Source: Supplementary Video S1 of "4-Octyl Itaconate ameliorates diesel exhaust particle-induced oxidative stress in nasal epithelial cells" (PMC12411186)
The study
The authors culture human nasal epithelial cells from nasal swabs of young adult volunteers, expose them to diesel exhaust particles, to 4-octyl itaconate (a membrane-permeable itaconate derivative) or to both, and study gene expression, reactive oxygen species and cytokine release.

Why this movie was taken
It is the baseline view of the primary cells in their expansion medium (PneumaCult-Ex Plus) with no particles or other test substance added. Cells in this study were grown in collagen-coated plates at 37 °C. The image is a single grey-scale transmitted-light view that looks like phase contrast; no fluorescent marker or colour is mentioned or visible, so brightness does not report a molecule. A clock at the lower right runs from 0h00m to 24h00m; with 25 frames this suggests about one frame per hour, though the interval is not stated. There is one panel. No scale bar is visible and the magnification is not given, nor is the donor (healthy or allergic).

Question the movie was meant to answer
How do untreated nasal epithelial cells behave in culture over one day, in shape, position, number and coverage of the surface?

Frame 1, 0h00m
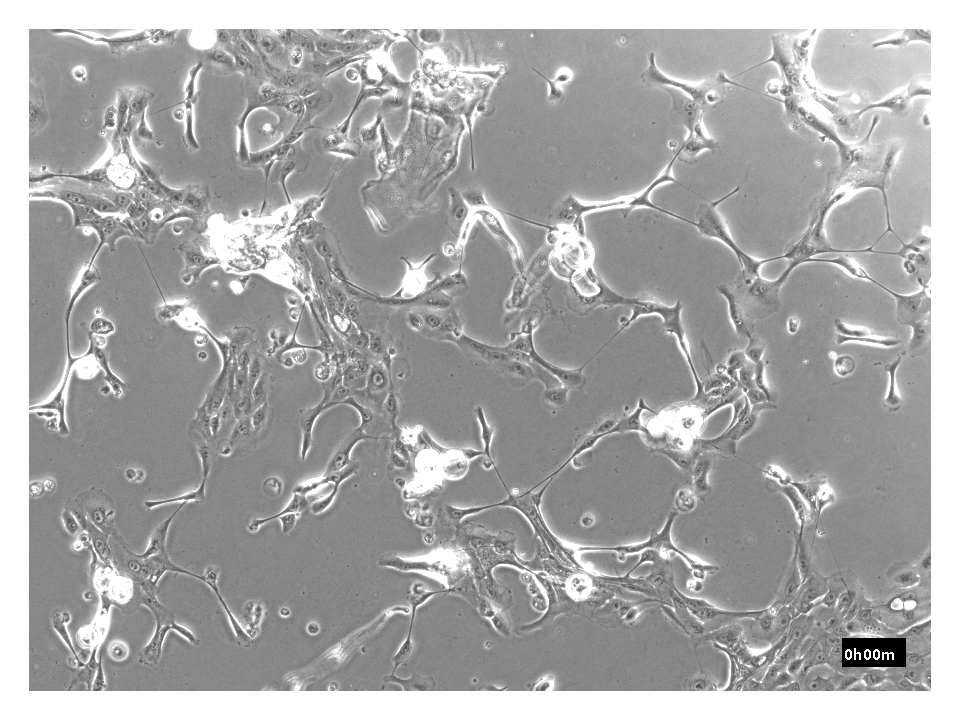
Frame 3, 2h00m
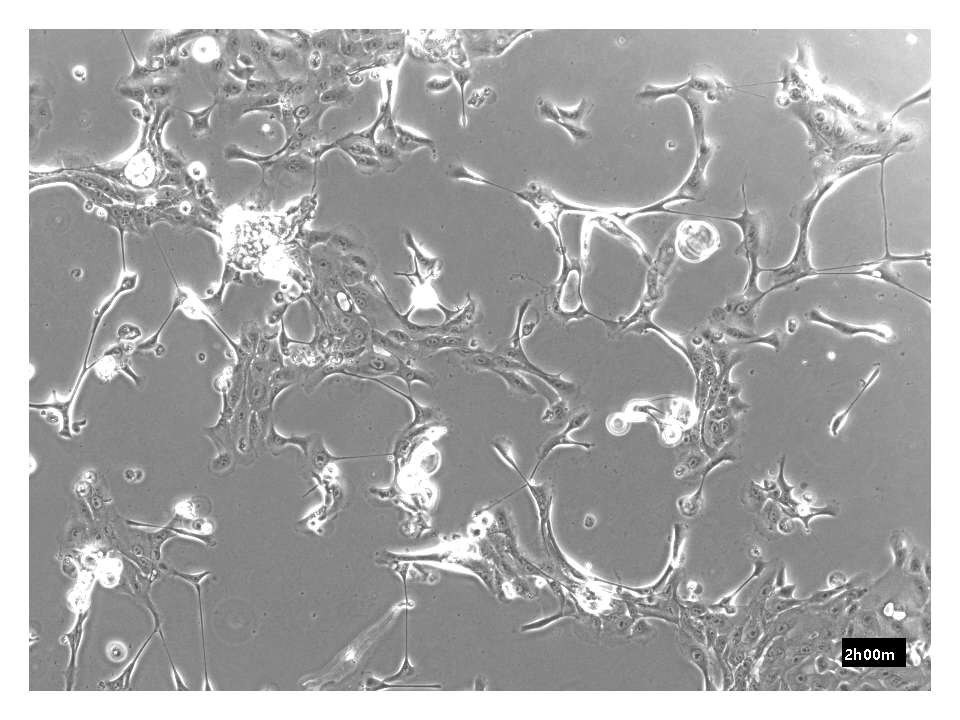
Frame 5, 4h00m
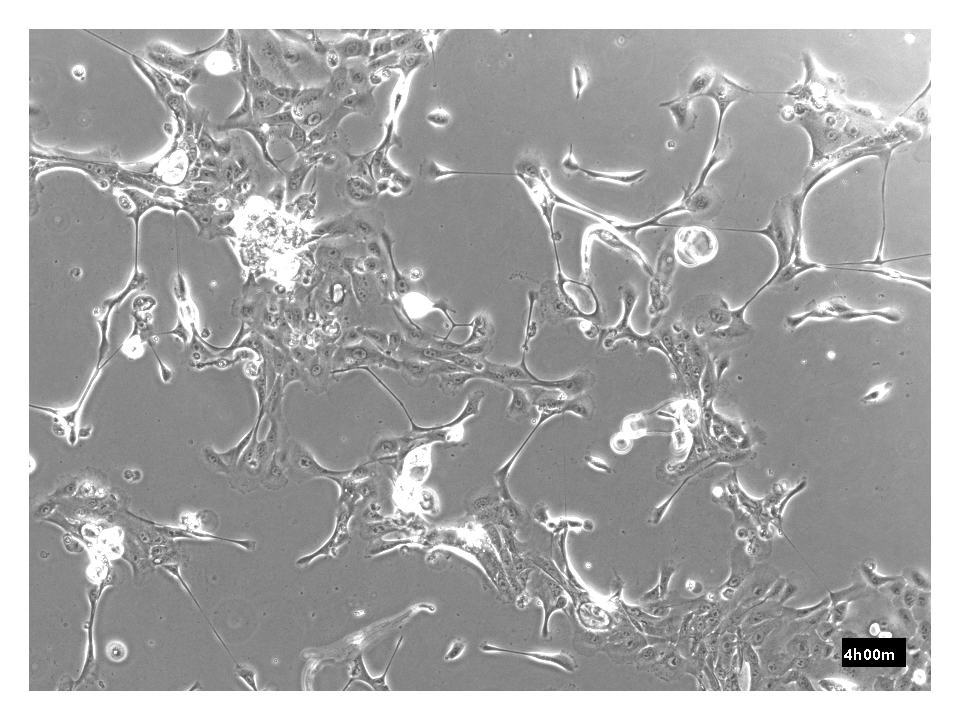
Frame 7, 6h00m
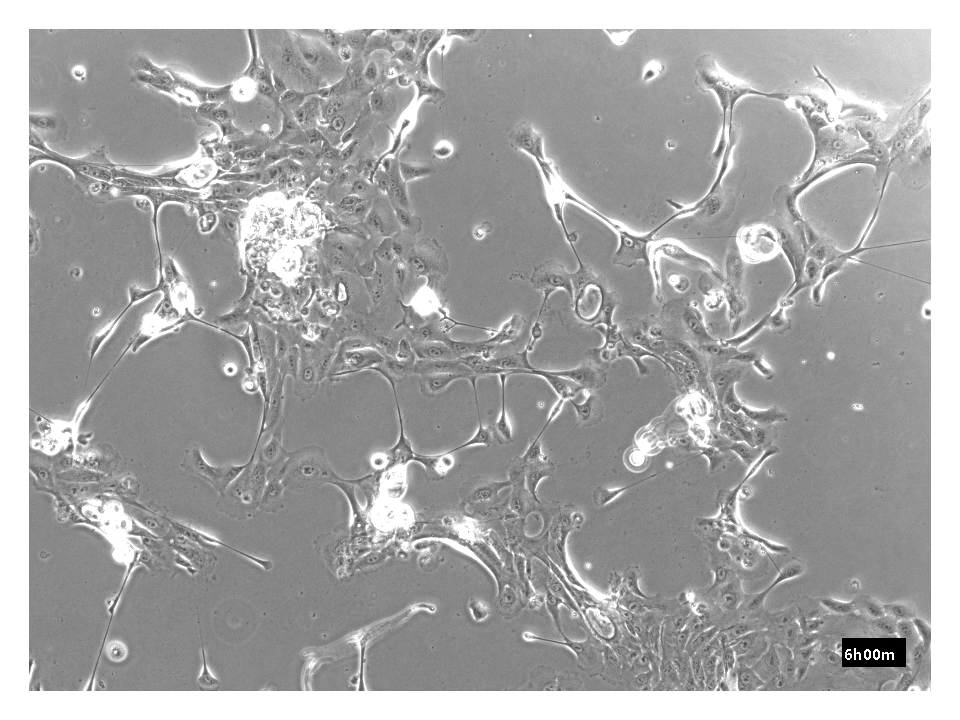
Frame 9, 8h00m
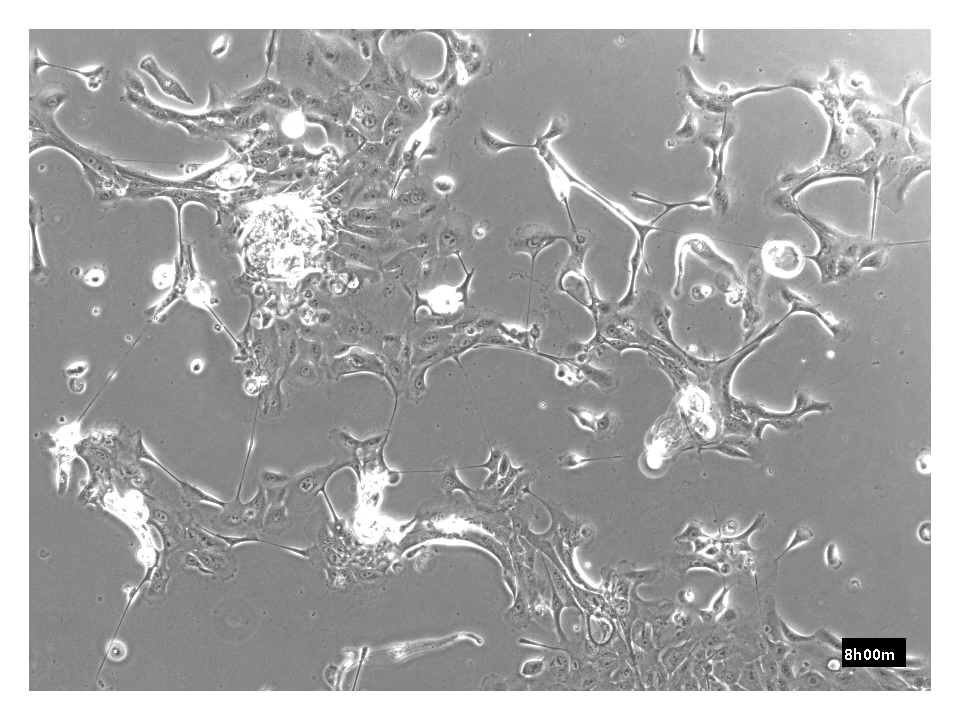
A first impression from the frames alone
One refractile sphere is carried in a single direction across most of the culture. Seen: a smooth, saturated round body beside the top of the large central mass can be followed nearly frame to frame, most securely from frame 4. It moves slowly rightward to about 8h, rides over the upper sheet toward its right edge by 16h, then goes beyond it in larger hourly steps (about 15-17h and 19-20h) and settles at the upper-right group along the line of a long thread. The notes mention only its last steps. Medium flow or stage drift is unlikely, because from about 10h to 19h the large ring-rimmed body on the right moves the opposite way while the central mass stays. Inference: the epithelium may transport it as cargo, first on the moving sheet and then by pull along a tether. If it is a cell aggregate or ciliated spheroid, it could also propel itself. Directed transport of an aggregate would redistribute cells without single-cell crawling.

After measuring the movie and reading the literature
One round body crosses a nasal cell culture
In one untreated culture of human nasal cells, a single round body about 45 µm wide moves roughly 1 mm in a day, partly at the pace of the cell sheet and partly in jumps several times faster, ending at another cell group across a gap; what moves it in the jumps is not seen.

What is not tested comes first. No step of this journey is caught in the act: frames are an hour apart, there is one movie and one travelling body, and no beads, dyes or cut threads. The track is solid; the cause is inferred.

A primary nasal culture is restless: cells crawl, islands merge, and rounded bodies sit on top. One such body is segmented in 20 of 20 frames to 19 h, then followed by eye into the upper-right group. Its path is about 773 px with net/path 0.89. The scale bar of Figure 1B, which looks like a late view of the same field, suggests about 45 µm across and just over 1 mm travelled (inferred). Static patches move at most 2 px per step, so the stage is steady.

The first reader proposed carriage by the sheet, then a pull along a tether. Comparison with neighbouring cells changes this. For the first seven hours, and again at 10-11 h and 12-15 h, the body keeps about sheet pace. In 5 steps on the sheet it is three to seven times faster than the cells around it, and in 2 steps it jumps more than 100 px across open surface. The sheet supplies under half of its displacement between 5 and 15 h.

In the gap, the body lies beside a lamella in 3 of 3 frames and a thread lies behind it, not ahead. An hour later it is at the upper-right group, the thread and a crawling cell stay behind, and a strand reaches it where a free process had been. This fits hand-over between cells. Against it, no carrier is seen in 5 of 7 fast steps, the crawling cell moves much less than the body at 16-17 h, and the body's apparent radius grows from about 14 to 17 px during the jumps.

The main rival is rolling by slow flow, with sticking between. In six fast steps 30 displacements of other bright bodies were 10 right, 9 left and 11 still, and the ring body went left at 10-19 h. This argues against bulk flow, but those bodies are mostly attached, the last jump has no control, and a light roller could behave differently.

The paper says only that the movie shows typical growth; all four figures were viewed. Nearest known is cargo carriage by Dictyostelium, with bead controls; riders occur in keratocyte sheets. What remains is one uncontrolled example in human nasal cells: clear as a track, open in mechanism, modest in interest.

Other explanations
1. Sheet carriage alone: rejected as sufficient; under half of the f6-f16 displacement, and it cannot cross the gap.
2. Free rolling or nudging by slow convection or plate handling, with sticking between: about 25-30%. For: fast steps are all rightward and have no visible carrier in 5 of 7; a loosely held sphere is the most flow-sensitive object. Against: other bodies 10 right, 9 left, 11 still in six fast steps; ring body goes left. Both are weak controls, because those bodies are mostly attached and links over 45 px were not allowed, so another fast roller would be missed. Stays open.
3. Stage drift: excluded.
4. Different bodies at different times: under 5% to f16; about 10-15% for f16-18 and f20-21, given the size change. Against: at each jump the old place is empty and no second body of that size lies nearby.
5. Self-propulsion by cilia or aggregate crawling: about 5%. Stop-and-go motion with no loops at hourly sampling; cilia cannot be resolved. Rotating nasal spheroids exist (PMC5364668).
6. Pull along one long thread throughout: not supported; the thread lies behind the body in f18-20.

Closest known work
Nearest: PMC6364505 (opened). Dictyostelium cells pick up, carry and lose 10-20 µm beads and assemble cargo; the success and speed are counted and beads alone do not move. Same idea of passive cargo on crawling cells; different organism, cargo and speed. Left as new: only one example of such passage, over about 1 mm, in a human airway culture, without the bead control.
PMC8918985 (opened): fish keratocyte sheets carry non-attached 'rider' cells and bridges; riders are part of the sheet and no long passage of a body is followed.
PMC3422298 (opened): aggregation depends on transport by migrating cells; general precedent.
PMC5364668 (opened): free nasal spheroids, some rotating by cilia; not on a sheet.
PMC11888266 (opened): ciliated airway CiliaBots, mostly spiral paths.
PMC7075903 (abstract only): correlated motion in monolayers; explains sheet motion, not cargo.

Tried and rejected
Two first segmentations found nothing because of unsuitable masks at the white border; a check fixes this and finds the body in f1-f20. Stage drift: rejected. Sheet-only carriage: rejected as sufficient. Common flow: tested in a check on other bodies, no shared shift, but the control is weak and the run stopped at f20-21. Ring body as flow control: tethered, and it moved right like the sphere until f11. Sheet estimates before f8 and after f17 rest on 3-8 patches (10-19 patches only in most later steps). Radius from f20 is unreliable; the rise at f16-19 is unexplained. The crawling cell in f17-18 moves far less than the body, which counts against simple dragging by it. Literature searches gave no direct match, limited to titles and abstracts.

